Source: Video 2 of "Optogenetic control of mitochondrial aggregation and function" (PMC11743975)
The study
The authors build a light-sensitive two-part protein system in cultured COS-7 cells and test what blue light does to the mitochondria and to cell function. One part, CIBN, is fixed to mitochondria by a Tom20 tag; the other, CRY2clust, is expressed in the cytosol. Under blue light, CRY2clust can bind itself and can bind CIBN.

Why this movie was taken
It shows live COS-7 cells co-transfected with both constructs; a companion movie shows cells with the mitochondrial construct only. Green (left half) is Tom20-CIBN-GFP, marking mitochondria; red (right half) is mCherry-CRY2clust. The halves appear to show the same field, in separate channels. Confocal imaging, 100x oil objective, 37 °C. A 488-nm laser, given at 10-s intervals, both images GFP and activates the system; 561 nm images mCherry. The text describes 60 min of illumination. No clock or scale bar is visible in the frames seen. Many file frames are repeats.

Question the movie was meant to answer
Do the distributions of the mitochondria and of CRY2clust change during blue light illumination, and if so how, when and where?

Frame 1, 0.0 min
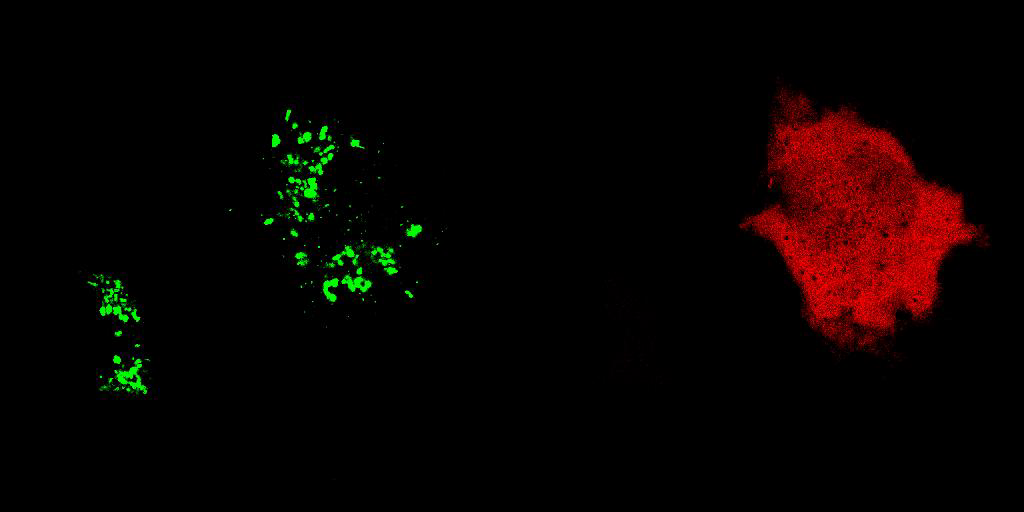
These COS-7 cells carry a light-controlled switch that could tie mitochondria together. Tom20 anchors CIBN-GFP in the outer mitochondrial membrane, facing the cytosol, while mCherry-CRY2clust is soluble. In other work, blue light excites the CRY2 flavin within seconds, letting it bind CIBN and self-associate; CRY2clust is a variant that oligomerises especially readily. A CRY2clust oligomer holding CIBN on two mitochondria could therefore bridge them, opposing the motor transport, fission and fusion that normally keep mitochondria distributed. The experiment asks whether CRY2clust leaves the cytosol for mitochondria, and whether the organelles then gather.

The switch still looks essentially unengaged in the co-expressing cell: CRY2clust fills it diffusely, out to its thin edges, without obvious enrichment where the mitochondria lie. The small dark spots are probably vesicles or other organelles that exclude it. Mitochondria are already short fragments and rounded clumps in separate groups, rather than a long tubular network, perhaps because Tom20-CIBN is overexpressed; any light-driven clustering must be judged against this baseline. A neighbouring cell has labelled mitochondria but barely detectable CRY2clust, making it a useful, though imperfect, internal comparison. The 488-nm scan that produced this image also delivers the first activating light.

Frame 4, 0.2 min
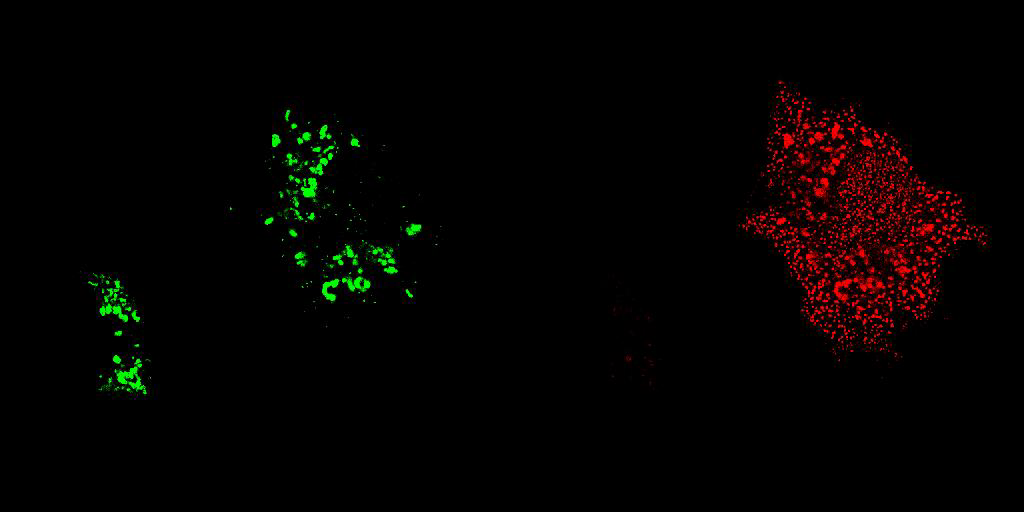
The switch has engaged, and CRY2clust is taking both routes open to it: self-association and binding to CIBN. Within about 10 s, the diffuse pool collapses into puncta throughout the cell, while larger CRY2clust patches reproduce the shapes of mitochondria, including the curved clump and the upper group. Soluble protein is probably captured by nearby CIBN on mitochondria, while molecules farther away meet each other first and nucleate oligomers.

The cytoplasmic puncta then become coarser and fewer, suggesting that small clusters merge or larger ones gain protein. They stay finer in a rounded, mitochondria-poor area that is probably the nucleus, where chromatin may restrict cluster movement and growth.

Mitochondria have barely moved, so recruitment precedes any gathering; bridging, if it follows, must act on these much slower bodies. The neighbour now shows faint CRY2clust spots near its mitochondria, so it is better treated as a low expresser than as a CRY2clust-free control.

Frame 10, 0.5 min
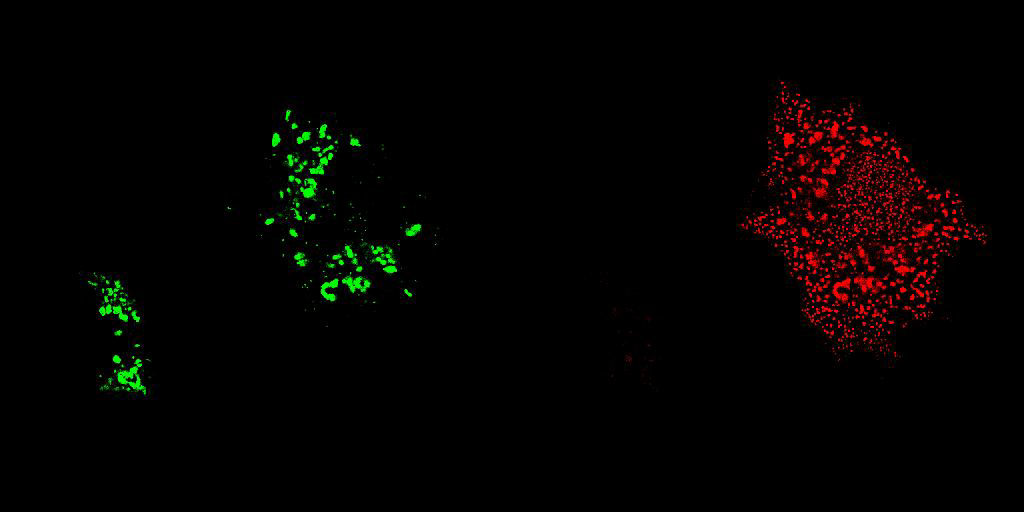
The system has passed from fast assembly into slower remodelling. Cytoplasmic CRY2clust puncta become fewer and more widely spaced, from about 500 to 400 clear of mitochondria, while each hardly grows. Neighbouring clusters may collide and stick now that little free protein is left to nucleate new ones, be captured by mitochondria, or leave the optical section. The puncta over the probable nucleus stay fine and dense, which fits the idea that chromatin limits how far clusters can travel and fuse.

CRY2clust still outlines the curved clump and the other large mitochondria, and its share on or beside mitochondria rises slightly, from about 27 to 31%, so recruitment holds. The mitochondria themselves keep both position and shape: the curved clump remains an open C, and the ring-shaped body beside it keeps its hollow centre, which CRY2clust also traces. Recruitment has therefore not yet pulled neighbouring organelles together visibly; any bridging must act more slowly. The low-expressing neighbour's mitochondria change little.

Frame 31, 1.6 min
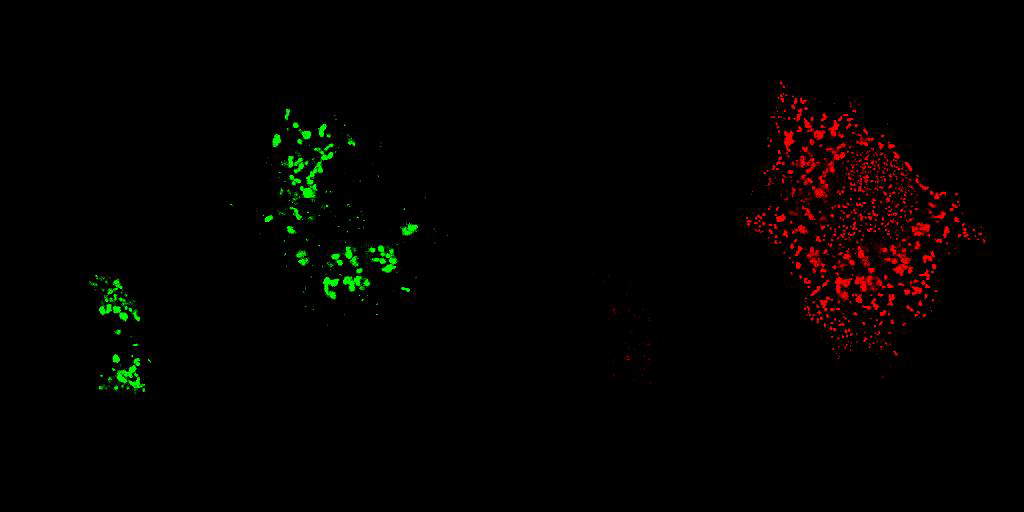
CRY2clust clusters keep being lost from the open cytoplasm, but more slowly than in the first half minute. Cytoplasmic puncta clear of mitochondria fall from about 400 to 320 with wider gaps between them, and many are irregular or elongated. This suggests that clusters collide and stick without rounding up, as gel-like aggregates would, rather than fusing like fluid droplets. Puncta over the probable nucleus thin out a little but stay fine, so restricted movement there remains a reasonable explanation.

The mitochondria now change shape more than position. The curved clump's lower arm shortens, although its arc is still open, and the ring-shaped body beside it becomes lobed as its hollow centre starts to fill. CRY2clust follows these changes, as expected if it stays bound to CIBN and draws adjoining membranes together. Yet the separate groups do not converge, so any bridging is still local. Rounding caused by light stress or a focus shift remains possible.

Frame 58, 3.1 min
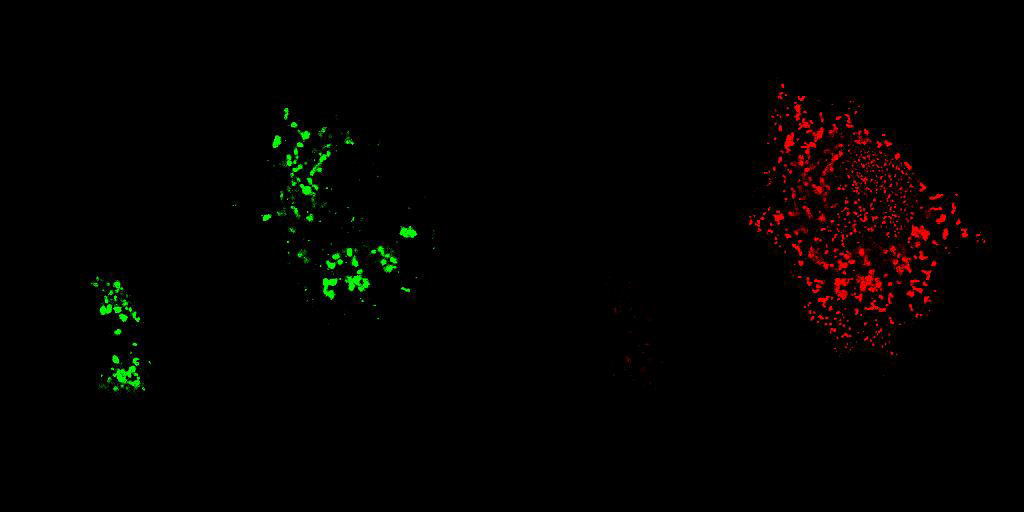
CRY2clust is still leaving the open cytoplasm, now at a slower rate, while the mitochondria rearrange only locally. Cytoplasmic clusters clear of mitochondria fall from about 320 to 250 and remain irregular, with several elongated ones along the cell margin and in the side protrusion. This fits sticky clusters that meet less often once they are large and slow, or are taken up by mitochondria. Puncta over the probable nucleus stay fine, so the compartment difference persists.

Mitochondria still show no convergence between groups. Within the lower group, the lobes of the former ring-shaped body pack closer and CRY2clust marks them, consistent with short-range bridging. The isolated mitochondrial clump near the protrusion becomes brighter and more compact in both channels. In the upper group, by contrast, several bodies shrink or fade in both signals together; a slight focus change explains this more simply than CRY2clust release, and it makes the compaction elsewhere less certain. The low expresser's mitochondria keep their two groups, though the outer fringe of one begins to thin and draw in.

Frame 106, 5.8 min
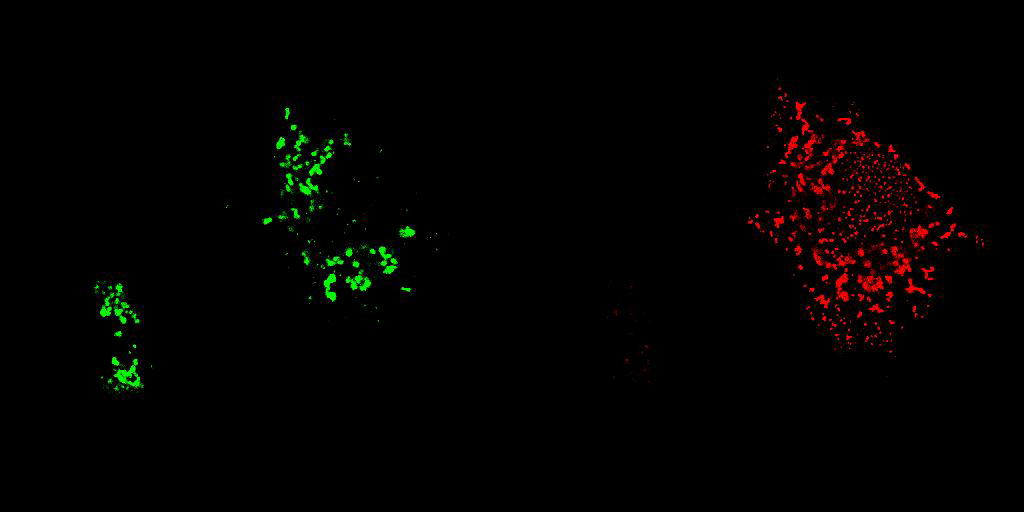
CRY2clust keeps leaving the open cytoplasm while the mitochondria change shape locally. Cytoplasmic clusters clear of mitochondria become sparser, from about 250 to 200, and the share of CRY2clust on or beside mitochondria rises to about 42%, so capture by mitochondria is probably part of the loss. Clusters near the margin form rods and branched, Y-like shapes that persist for minutes. This strengthens the case for sticky, solid-like aggregates, since fluid droplets would round up. Puncta over the probable nucleus thin out gradually but stay small and separate.

In the lower mitochondrial group, the curved clump itself opens out, from a C to a nearly straight column by 5.8 min, and the former ring-shaped body fills its centre to become a compact cluster. CRY2clust matches both. The second change fits bridging between organelles already in contact, although tilting could look similar. The main groups remain apart.

The isolated clump near the protrusion dims and then recovers in both signals, so its earlier apparent compaction was probably a focus change. The low expresser's mitochondria keep two groups, but the outer ones draw inward, and the area holding its CRY2clust-rich neighbour's clusters also shrinks, by about 9% since 0.5 min. Both cells may therefore be retracting.

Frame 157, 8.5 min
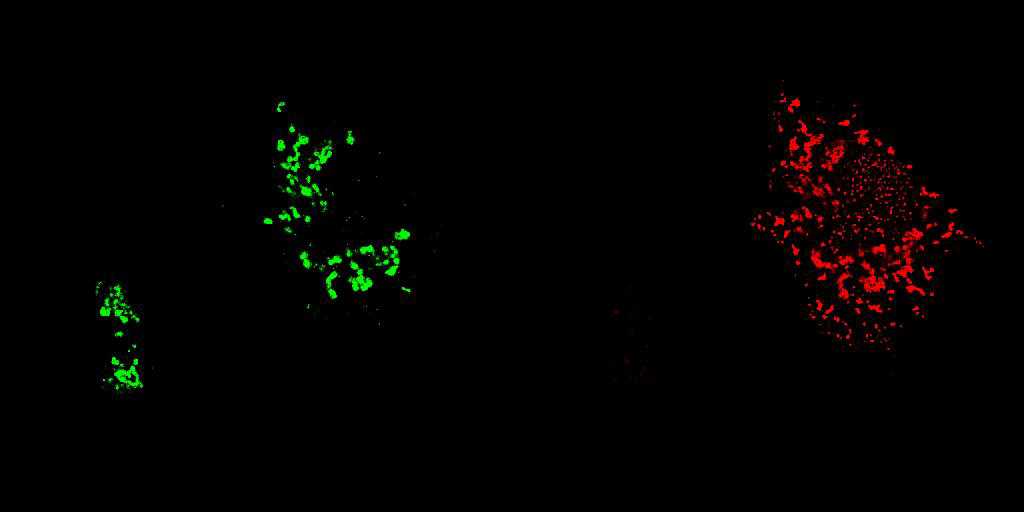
Sticky CRY2clust assemblies keep linking up, and the mitochondria that carry them form more continuous local strings and clumps. In the lower group, bodies lining the edge of the probable nucleus fill in and now almost touch, and CRY2clust marks the same path. The isolated clump near the protrusion shifts slightly toward this group, and CRY2clust patches nearly close the gap between them. This fits short-range bridging, possibly helped by cytoplasmic clusters acting as linkers. In the upper group, a few bodies also draw into a ring-like clump seen in both signals, although focus drift could contribute. The former curved clump stretches into a narrow, gently bent column.

Fine clusters near the lower margin become fewer, while Y-shaped and rod-like aggregates persist. Puncta over the probable nucleus become sparser and dimmer but remain small. The main groups still do not merge.

The outermost CRY2clust clusters in both side protrusions keep moving toward the cell body, so the cell itself is probably retracting. The low expresser's outer mitochondria also draw inward. That makes a general response to the light, acting alongside any bridging, more likely rather than less.

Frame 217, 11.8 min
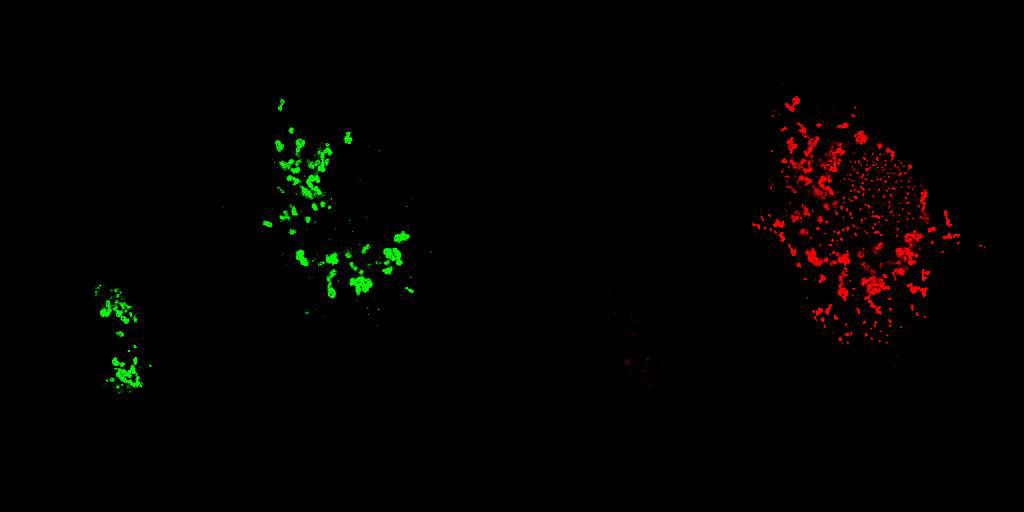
The CRY2clust-coated mitochondria now gather into compact clumps rather than continuous strings. At the right of the lower group, bodies arranged in an open curve close into a rosette, mostly in the last minute, and CRY2clust takes the same shape. The central clump also stays dense, while the left-hand mass and the body above it line up as a narrow column. This fits bridging that shortens gaps between immediate neighbours. The near-continuous row I described along the probable nucleus did not last: its middle bodies dim in both signals, through focus or displacement, leaving gaps.

CRY2clust clusters without mitochondrial signal keep joining too. Beside the nucleus, rod-like pieces at the cell margin swing parallel to the edge and form one long strand by about 10 min, which then persists. The cortex or membrane probably guides this alignment. The fine nuclear puncta barely change.

The main mitochondrial groups remain apart. The low expresser's mitochondria keep two groups but occupy about a third less area than at the start, as the outer ones draw in or fade. Compaction of the mitochondrial field is therefore not peculiar to the strongly co-expressing cell.

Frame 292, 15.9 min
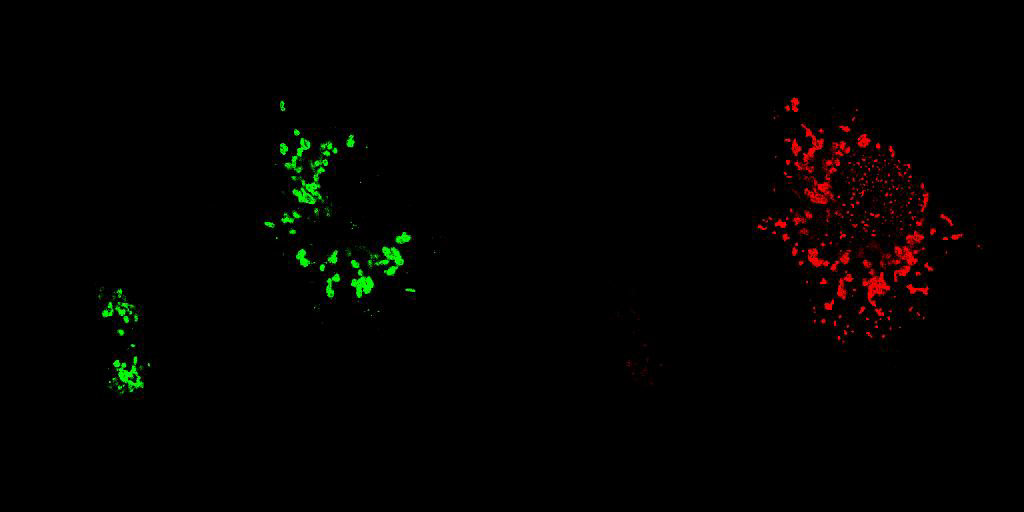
The CRY2clust-coated mitochondria keep rearranging locally, with gains in one place and losses in another. In the upper group, bodies beside the probable nucleus draw into a dense mass over several minutes. CRY2clust condenses into the same shape, as expected if it holds neighbouring outer membranes together, though focus may add to the brightening. In the lower group, the central clump stays compact, but the rosette opens again early on into an irregular, elongated clump, and a gap appears in the narrow column on the left. I therefore read too much permanence into those shapes: the contacts may be flexible or few enough for motors and cytoskeletal movement to remodel them, or parts may leave the optical section.

CRY2clust-only clusters near the lower margin become fewer. The strand at the cell edge persists, supporting solid-like cohesion; the dumbbell-like body nearby also persists, but it carries a rod of Tom20-CIBN signal and is probably a coated mitochondrion. Nuclear puncta remain fine. The main mitochondrial groups still do not converge, and the low expresser's mitochondrial field narrows slightly further.

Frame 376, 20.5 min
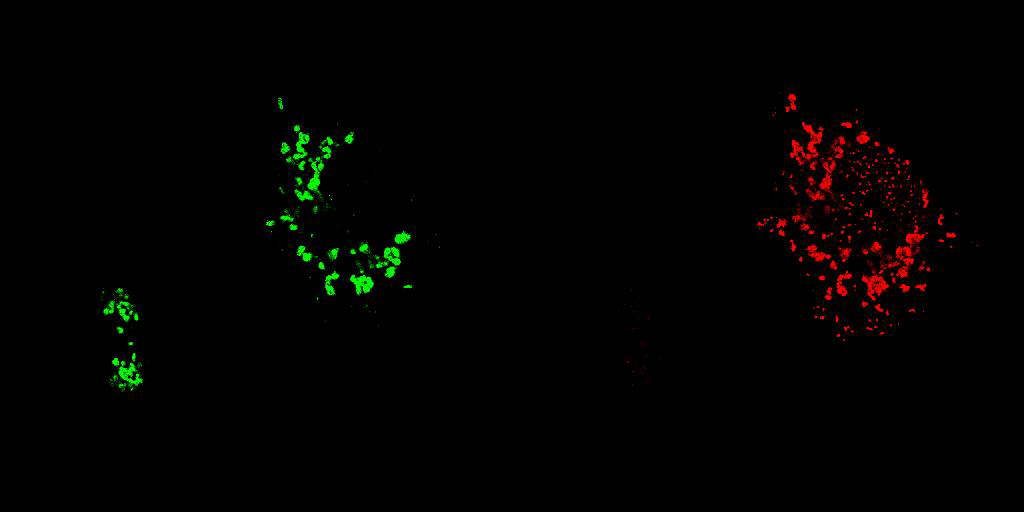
The coated mitochondria still rearrange within their groups, and contacts form and loosen without drawing the groups together. In the upper group, the dense mass beside the probable nucleus breaks into dimmer pieces by about 19 min, then a compact bright body and a short chain above it reappear in both signals. Flexible tethering would allow this, but so would bodies tilting through the focal plane. In the lower group, the left column curls into a C shape that CRY2clust follows, and the opened rosette closes again into a ring of abutting bodies. The central clump stays compact, making it the most durable local gathering so far.

Cytoplasmic CRY2clust structures are less permanent than they seemed: the rod in the side protrusion bends, swings and shortens, and the dumbbell-like body shrinks and partly separates. The outermost cluster of that protrusion all but disappears, as if the protrusion is emptying or retracting.

Nuclear puncta thin further, perhaps through slow merging or fading. The low expresser's mitochondria now change little in arrangement, although they dim a little.

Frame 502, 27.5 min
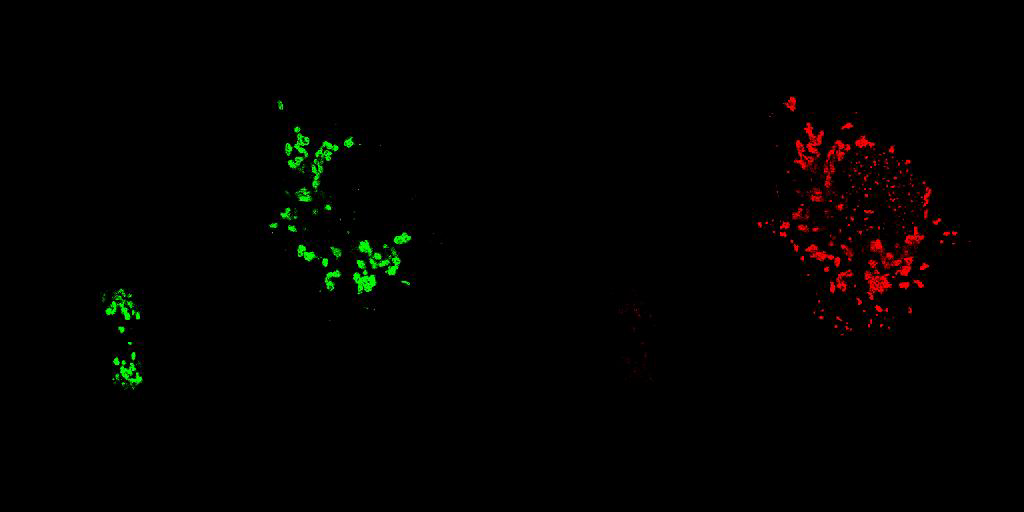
Local contacts between mitochondria keep turning over, but some now last for minutes. In the upper group, the chain beside the probable nucleus first curls into a hook. Its lower end then fades within about two minutes, and a diffuse clump reappears there by the end, separated from the chain. CRY2clust dims there too, so this end probably left the focal plane or detached. The rest of the chain persists as linked, ring-like bodies, as expected for an outer-membrane label around rounded mitochondria, perhaps held by flexible tethers.

In the lower group, small bodies between the central clump and the rosette become brighter and fill the gap, while the rosette, closed at 20.5 min, opens into an arc. CRY2clust marks the same area, so short-range bridging may be exchanging partners there, though focus could contribute. The central clump and the C-shaped body persist.

Nuclear CRY2clust puncta thin slightly but stay fine. The main groups do not converge, and the low expresser's mitochondria change little.

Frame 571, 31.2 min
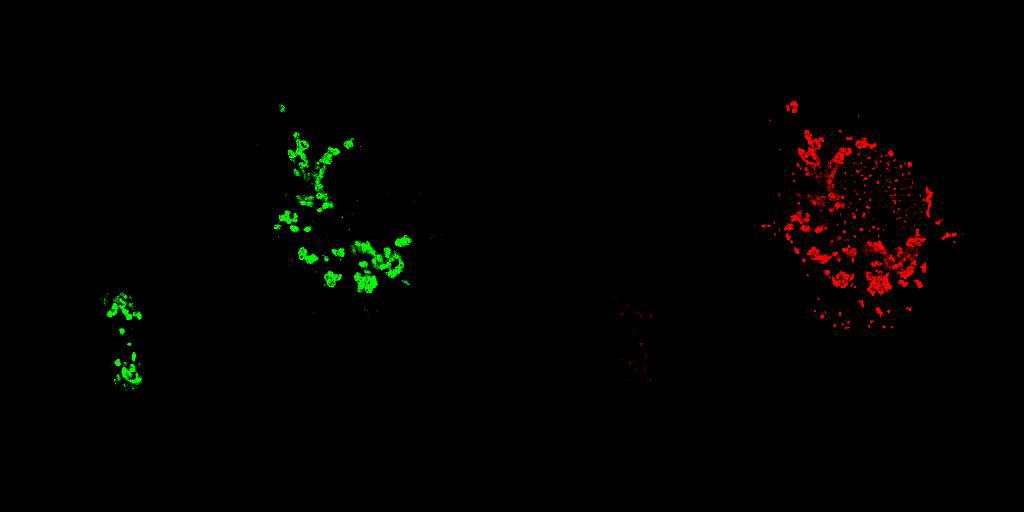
The mitochondria in the upper group re-form a longer local string. Between about 28 and 29.4 min, Tom20-CIBN signal fills in below the chain beside the probable nucleus, and the chain reaches the bodies beneath it, then stays almost continuous while thinning in the middle. CRY2clust follows the same path. This quick reconnection makes lasting detachment of the chain's lower end less likely than I suggested; it had probably tilted or moved out of the optical section.

In the lower group, the C-shaped body folds into a compact, lobed clump by about 30 min and holds that form. The bodies around the former rosette join into a thicker arc in the last minute or so, so its opening was again reversible. CRY2clust matches both shapes, as expected if flexible tethers let neighbours fold together and new contacts form.

The CRY2clust strand at the cell margin persists and thickens by the end. Nuclear puncta remain fine, the main groups do not converge, and the low expresser's mitochondria change little.

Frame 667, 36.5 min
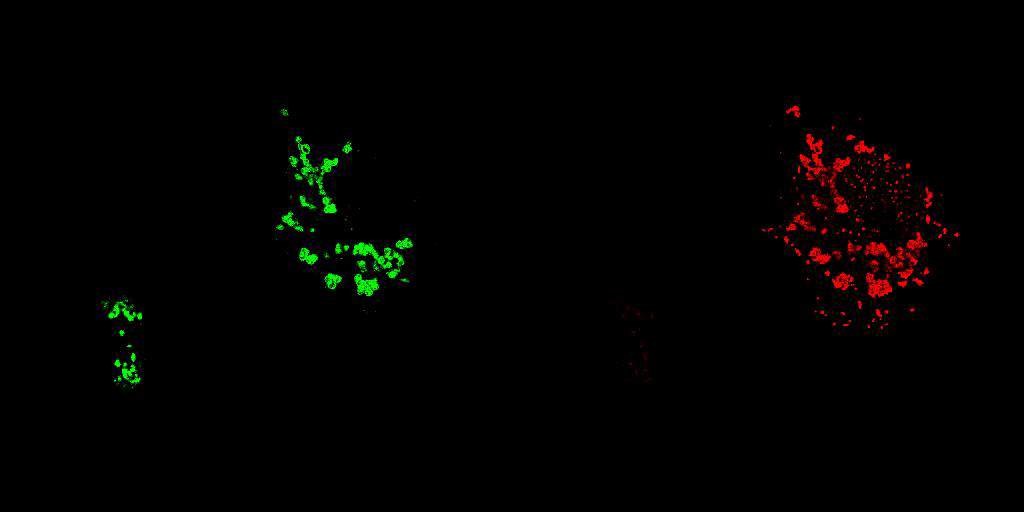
The coated mitochondria keep trading loose contacts for compact ones, and the upper group as a whole begins to draw inward. Its outer tips move toward the probable nucleus, and the spread of labelled mitochondria about their centre narrows by about 4%, continuing a decline that set in at about 27 min. At the lower end of the string beside the nucleus, bodies draw together between about 32 and 34 min into one dense clump, which then holds. CRY2clust concentrates there too, so short-range bridging remains a good reading. The string above thins to small beads, while its upper arm shortens into a thicker clump and separates further from the body at its tip. From about 34.7 min, bodies fill the fork between the two arms, probably forming new contacts, though focus could contribute. In the lower group, the central clump and lobed body persist, and the arc stays curved without closing.

The CRY2clust strand at the cell margin divides from about 34 min and ends as a row of small pieces, so it was less durable than I suggested; breakage or tilting out of focus could explain this.

Nuclear puncta stay fine. The low expresser's mitochondria also draw inward and dim, so cell retraction or light stress could contribute.

